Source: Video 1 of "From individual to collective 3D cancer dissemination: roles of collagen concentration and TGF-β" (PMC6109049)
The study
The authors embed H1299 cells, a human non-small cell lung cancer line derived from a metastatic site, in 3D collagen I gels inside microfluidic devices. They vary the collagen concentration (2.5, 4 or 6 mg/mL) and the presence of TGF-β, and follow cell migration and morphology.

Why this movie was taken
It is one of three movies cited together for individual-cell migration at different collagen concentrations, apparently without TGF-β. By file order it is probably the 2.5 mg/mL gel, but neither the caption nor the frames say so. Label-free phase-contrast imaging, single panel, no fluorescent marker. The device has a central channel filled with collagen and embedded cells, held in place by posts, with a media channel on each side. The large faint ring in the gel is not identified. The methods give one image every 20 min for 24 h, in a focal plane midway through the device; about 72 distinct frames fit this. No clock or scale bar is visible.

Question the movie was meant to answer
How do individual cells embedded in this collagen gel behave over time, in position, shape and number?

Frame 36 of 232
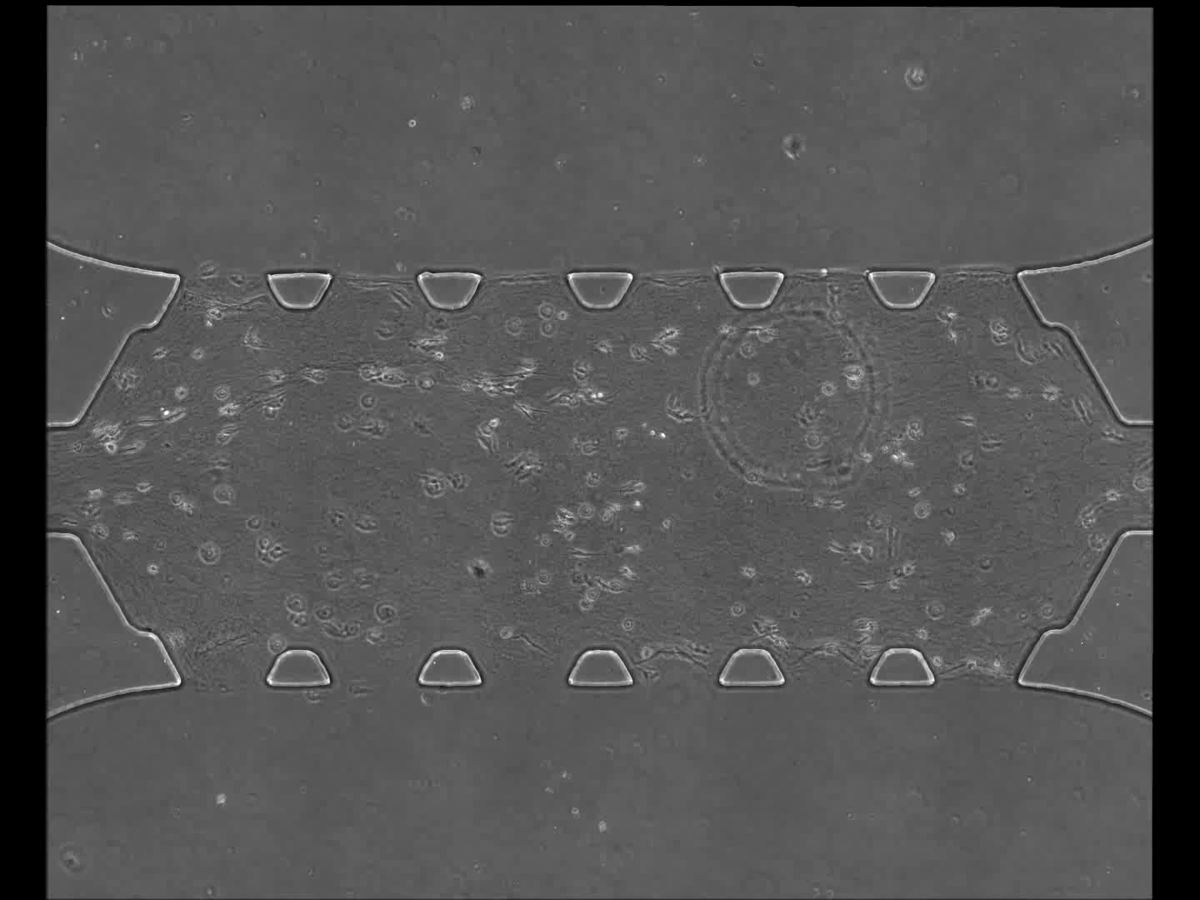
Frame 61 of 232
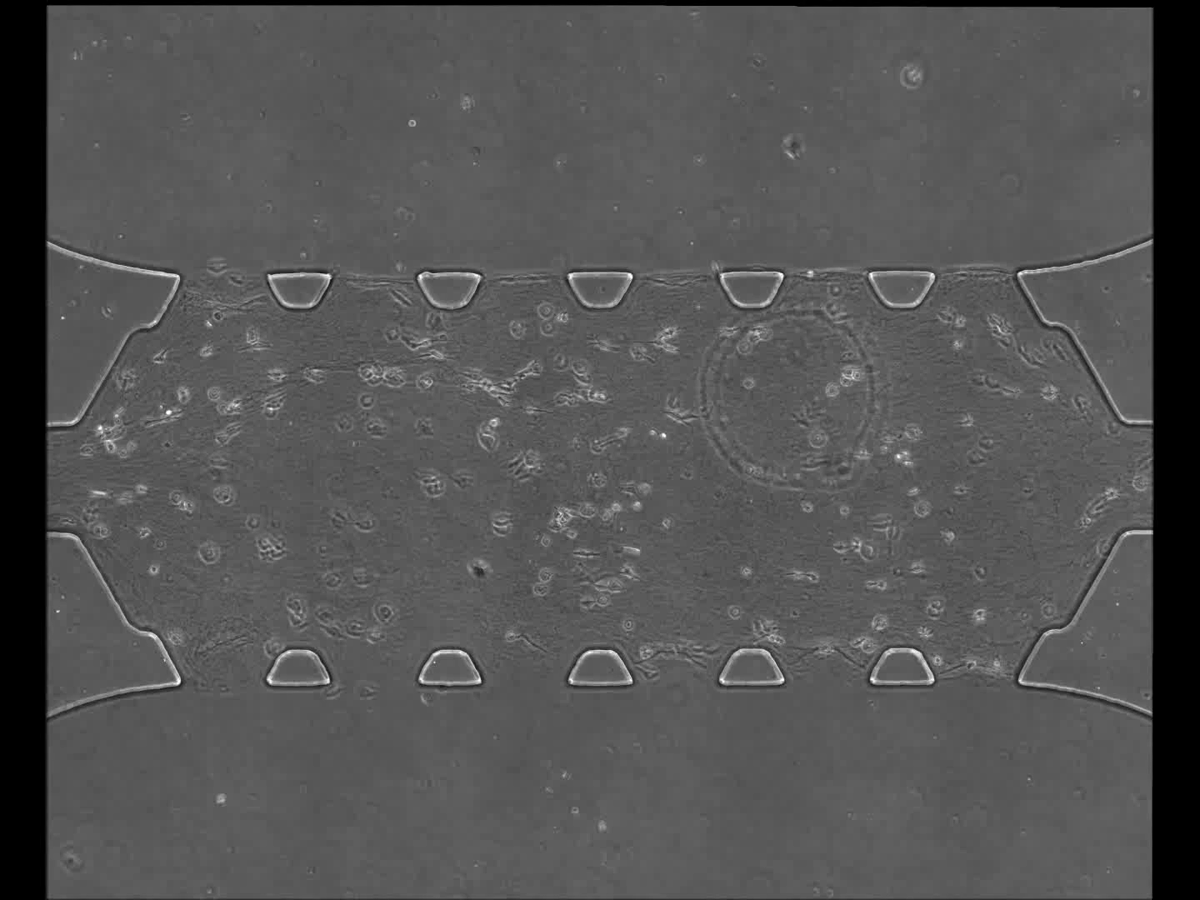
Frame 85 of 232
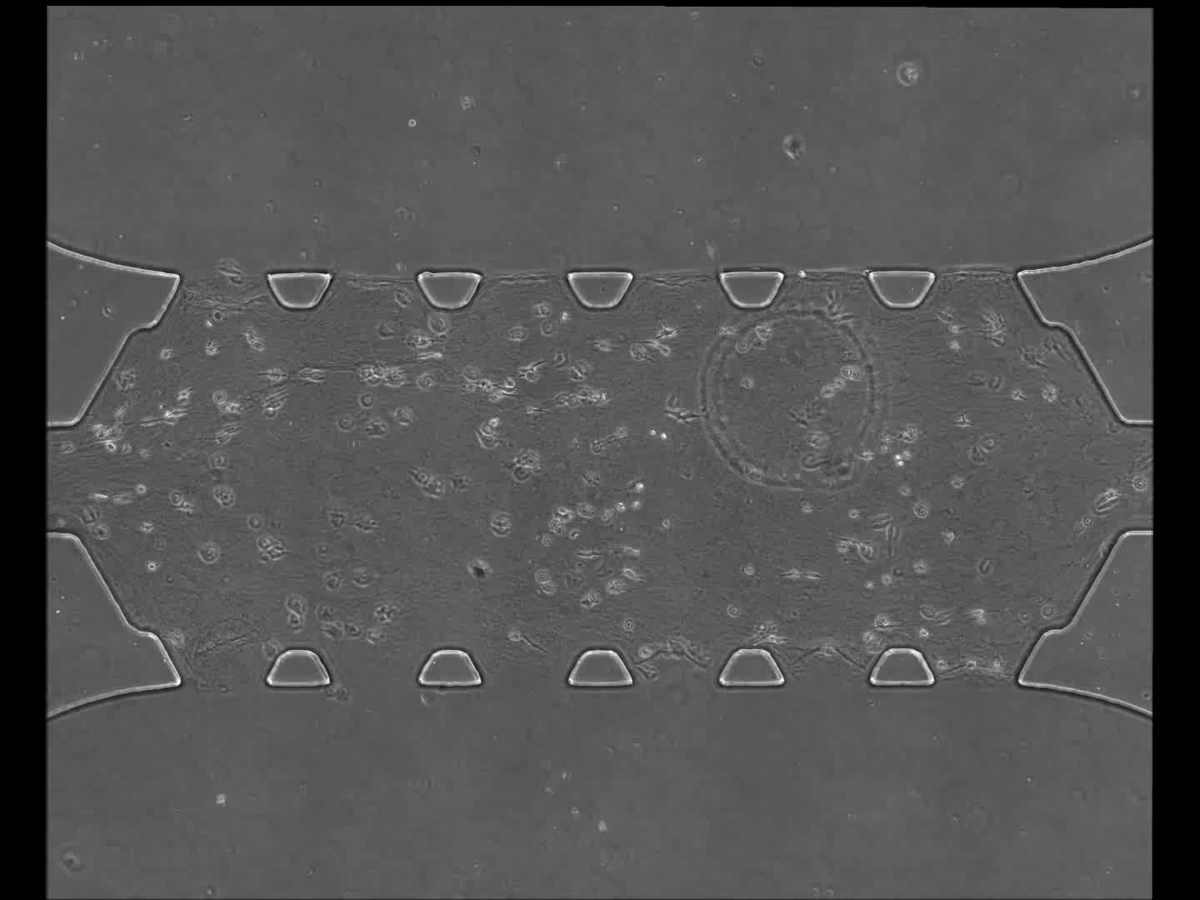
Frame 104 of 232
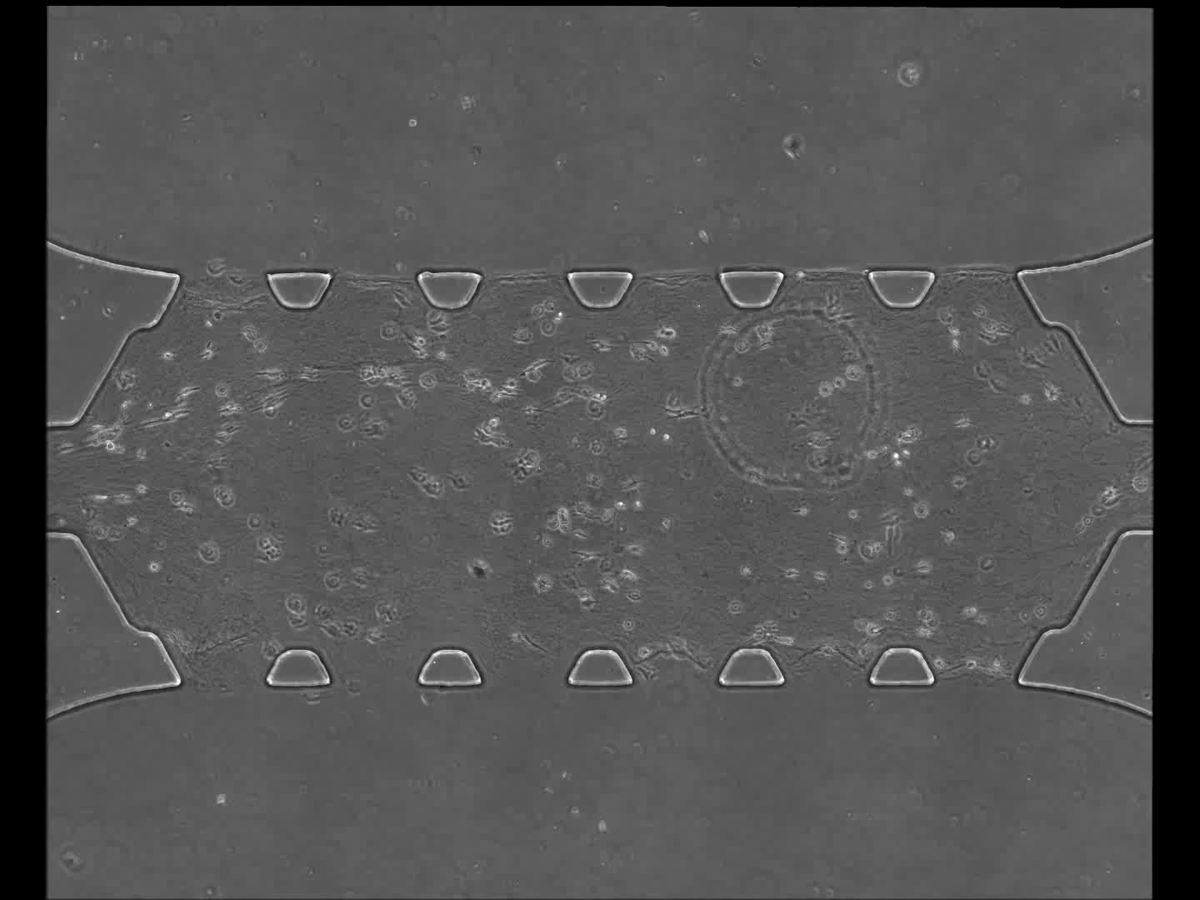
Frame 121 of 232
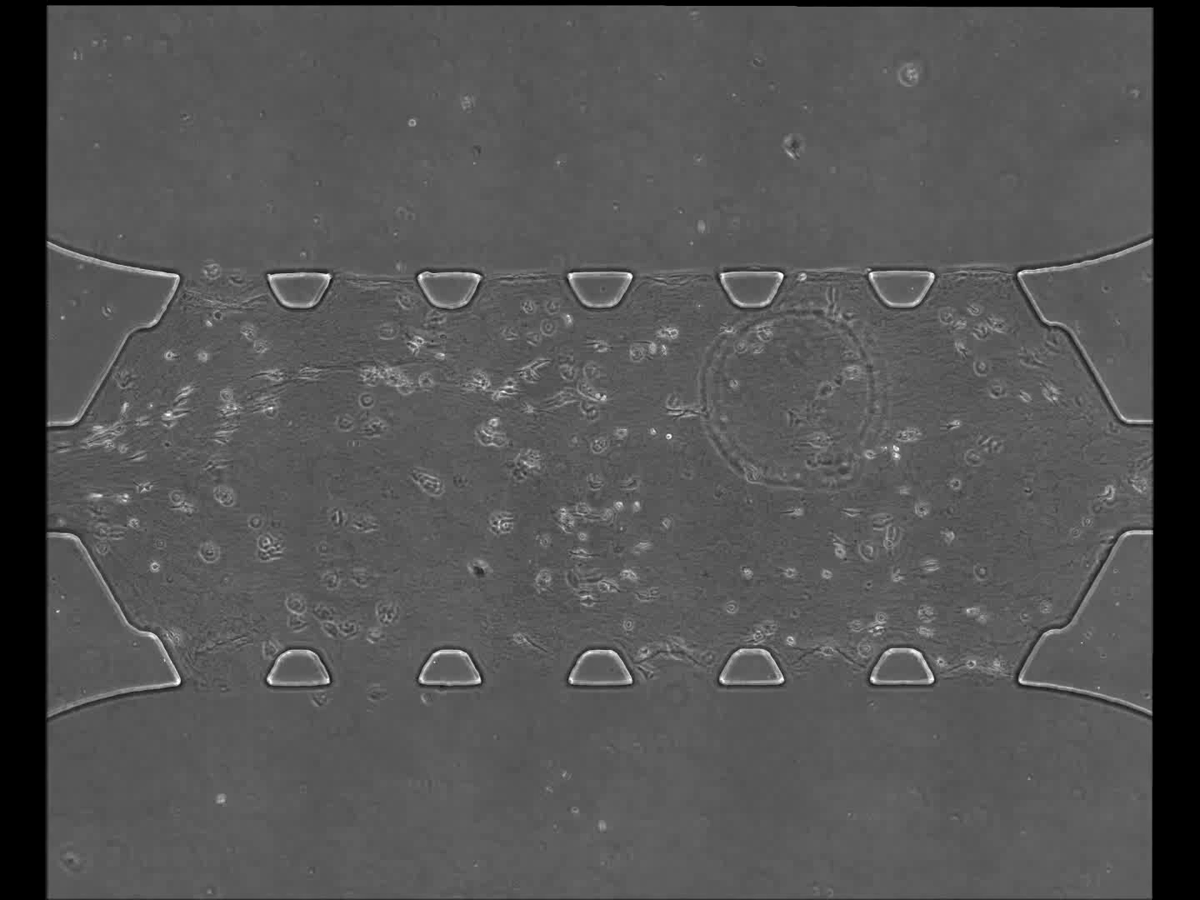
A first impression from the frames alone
Likely daughters separate along the channel axis and make the clearest interior movements. Seen: compact cells become two matched bodies in line with the channel, and the gap widens along that line. In the second pair, end-to-end spindles (about frames 59-85) lose contact and move apart by frames 104-137. Most undivided neighbours only change shape in place. Established: in other cells, spindle orientation can follow interphase adhesion and matrix axis, and daughters may move more persistently after mitosis. Inference: division may be a main trigger of displacement here, by renewing polarity and adhesions or through the matrix space opened by mitotic pushing. Migration averages would then partly reflect proliferation.

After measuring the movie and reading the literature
Two cell pairs drift apart; division unproven driver
In a collagen gel, two lung-cancer cells each turn into two bodies that drift apart over hours, moving farther than most other cells for a while, but these few cases do not show that dividing is the main reason cells move here.

The test that would settle this, nuclear tracks aligned to division with mitosis blocked in a control, cannot be run on these unlabelled files. What can be counted does not support division as a main trigger: at most 4 of 42 tracks moving over 10 px belong to the two pairs.

The pairs themselves are real, 2 of 2. Below the ring, one compact body becomes two similar bodies and the gap opens along the channel. Pair 1 reaches about 50 px by step 23; pair 2 lingers as end-to-end spindles and settles at about 35 px. Stage drift is about 1 px.

Are they daughters? Probably, but this is inferred. Width falls from about 15 to 12-13 px, near what halving the volume gives, yet an undivided neighbour is 13-14 px. Neither rounds up, and pair 2 is two-lobed for hours before parting. Elongated division is known in collagen, but an overlapping doublet coming apart could look alike. Later, the left body of pair 1 splits again, unequally, after about 24 steps and its pieces shrink; its sister becomes a small bright sphere; the left body of pair 2 darkens and stops. Faulty division or poor health is possible.

Do they move more? For a time. Over 16 steps, 3 of 4 bodies exceed the 95th percentile of other tracks, then slow. But pair 2 shows no such excess in its first 9 steps, some undivided cells move nearly as far, and the comparison includes debris and loses fast cells. The axis is not special: 35 of 42 large movements are mainly horizontal, as the paper's 2.5 mg/mL trajectories also look.

The sister movies give a mixed answer. Videos 2 and 3 each contain one clear division, with rounding and then elongated daughters at a steep angle. Both pairs stay within about 22 px, unlike Video 1. Yet one daughter in each moved 12.1 and 17.9 px, more than nearly all other tracks there, while its sister moved 2.2 px. Overall 5 of 8 post-split bodies are unusually displaced; ordinary elongation at cytokinesis could account for part of that.

The paper reports proliferation and clonal clusters, but not daughter dispersal in what was read. A post-division burst is established in embryonic skin. What remains is a possible small case of it in H1299 cells. Cause and mechanism are untested.

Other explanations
1) Two cells overlapping in z, or an older touching doublet, slide apart: about 25% for at least one pair. For: pair 2 looks two-lobed long before parting, one focal plane, no rounding. Against: each starts as one compact body only slightly wider than a single cell.
2) Abnormal division or fragmentation of dying cells: about 15%. For: the left body of pair 1 splits again, unequally, about 24 steps (8 h) after the first split, too soon for a normal H1299 cycle (established knowledge), and its pieces shrink; its sister is a small bright sphere by s39-41; the left body of pair 2 turns dark and still from about s37. Against: both first splits give similar bodies that stay active for hours; focus change can alter brightness.
3) A general post-mitotic burst of migration: about 15%. For: 5 of 8 post-split bodies are above the 95th percentile, and in Videos 2 and 3 one daughter outranks 120 of 121 and 123 of 123 other tracks; excess fades within hours in Video 1. Against: 3 of 8 bodies do not exceed it, pair 2 shows no excess in its first 9 steps, daughters in Videos 2 and 3 stay within about 22 px, and ordinary elongation at cytokinesis shifts a centroid by a similar amount.
4) Drift, codec or tracking artefact: <3%. The bodies move oppositely, drift is about 1 px, and both pairs were checked by eye.

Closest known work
Nearest: PMC10553821 (opened, passages). Newborn embryonic skin mesenchymal cells separate at cytokinesis, then move fast and persistently for about 180 min before slowing, with the division plane aligned to tissue tension. Same: separation, a temporary excess, a shared axis. Different: tissue, labelled nuclei, many tracked divisions. What is left as new: only a possible case in H1299 cells in collagen, from two unlabelled pairs not aligned to mitosis.
PMC4872764 (opened, passages): HT1080 and MDA-MB-231 in 3D collagen often divide while elongated; the long axis predicts the division axis. Makes unrounded mitosis plausible; no daughter-migration claim in the passages read.
PMC7887597 (abstract opening only): single cancer cells push on collagen to elongate in mitosis.
PMC5293277 (abstract opening only): H1299 migration in microfluidic collagen-Matrigel gels.
PMC4589685 (abstract opening only): collagen fibre alignment modulates 3D migration.

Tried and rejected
A loose split detector gave 90 candidates, mostly out-of-focus rings breaking into two detections; rejected by eye. A strict detector (gap growing to >=17 px) gave 9, 4 and 1 candidates in Videos 1-3; it recovered both named pairs, and one convincing division in each of Videos 2 and 3. The top mover (track 40, 41.8 px) was set aside as a likely identity swap. My first view that daughters in Videos 2 and 3 simply do not move was too strong: measured, one of two in each does. A first combined script returned nothing and was rerun. Literature searches; none found a division-aligned migration study in H1299, in titles and abstract openings.

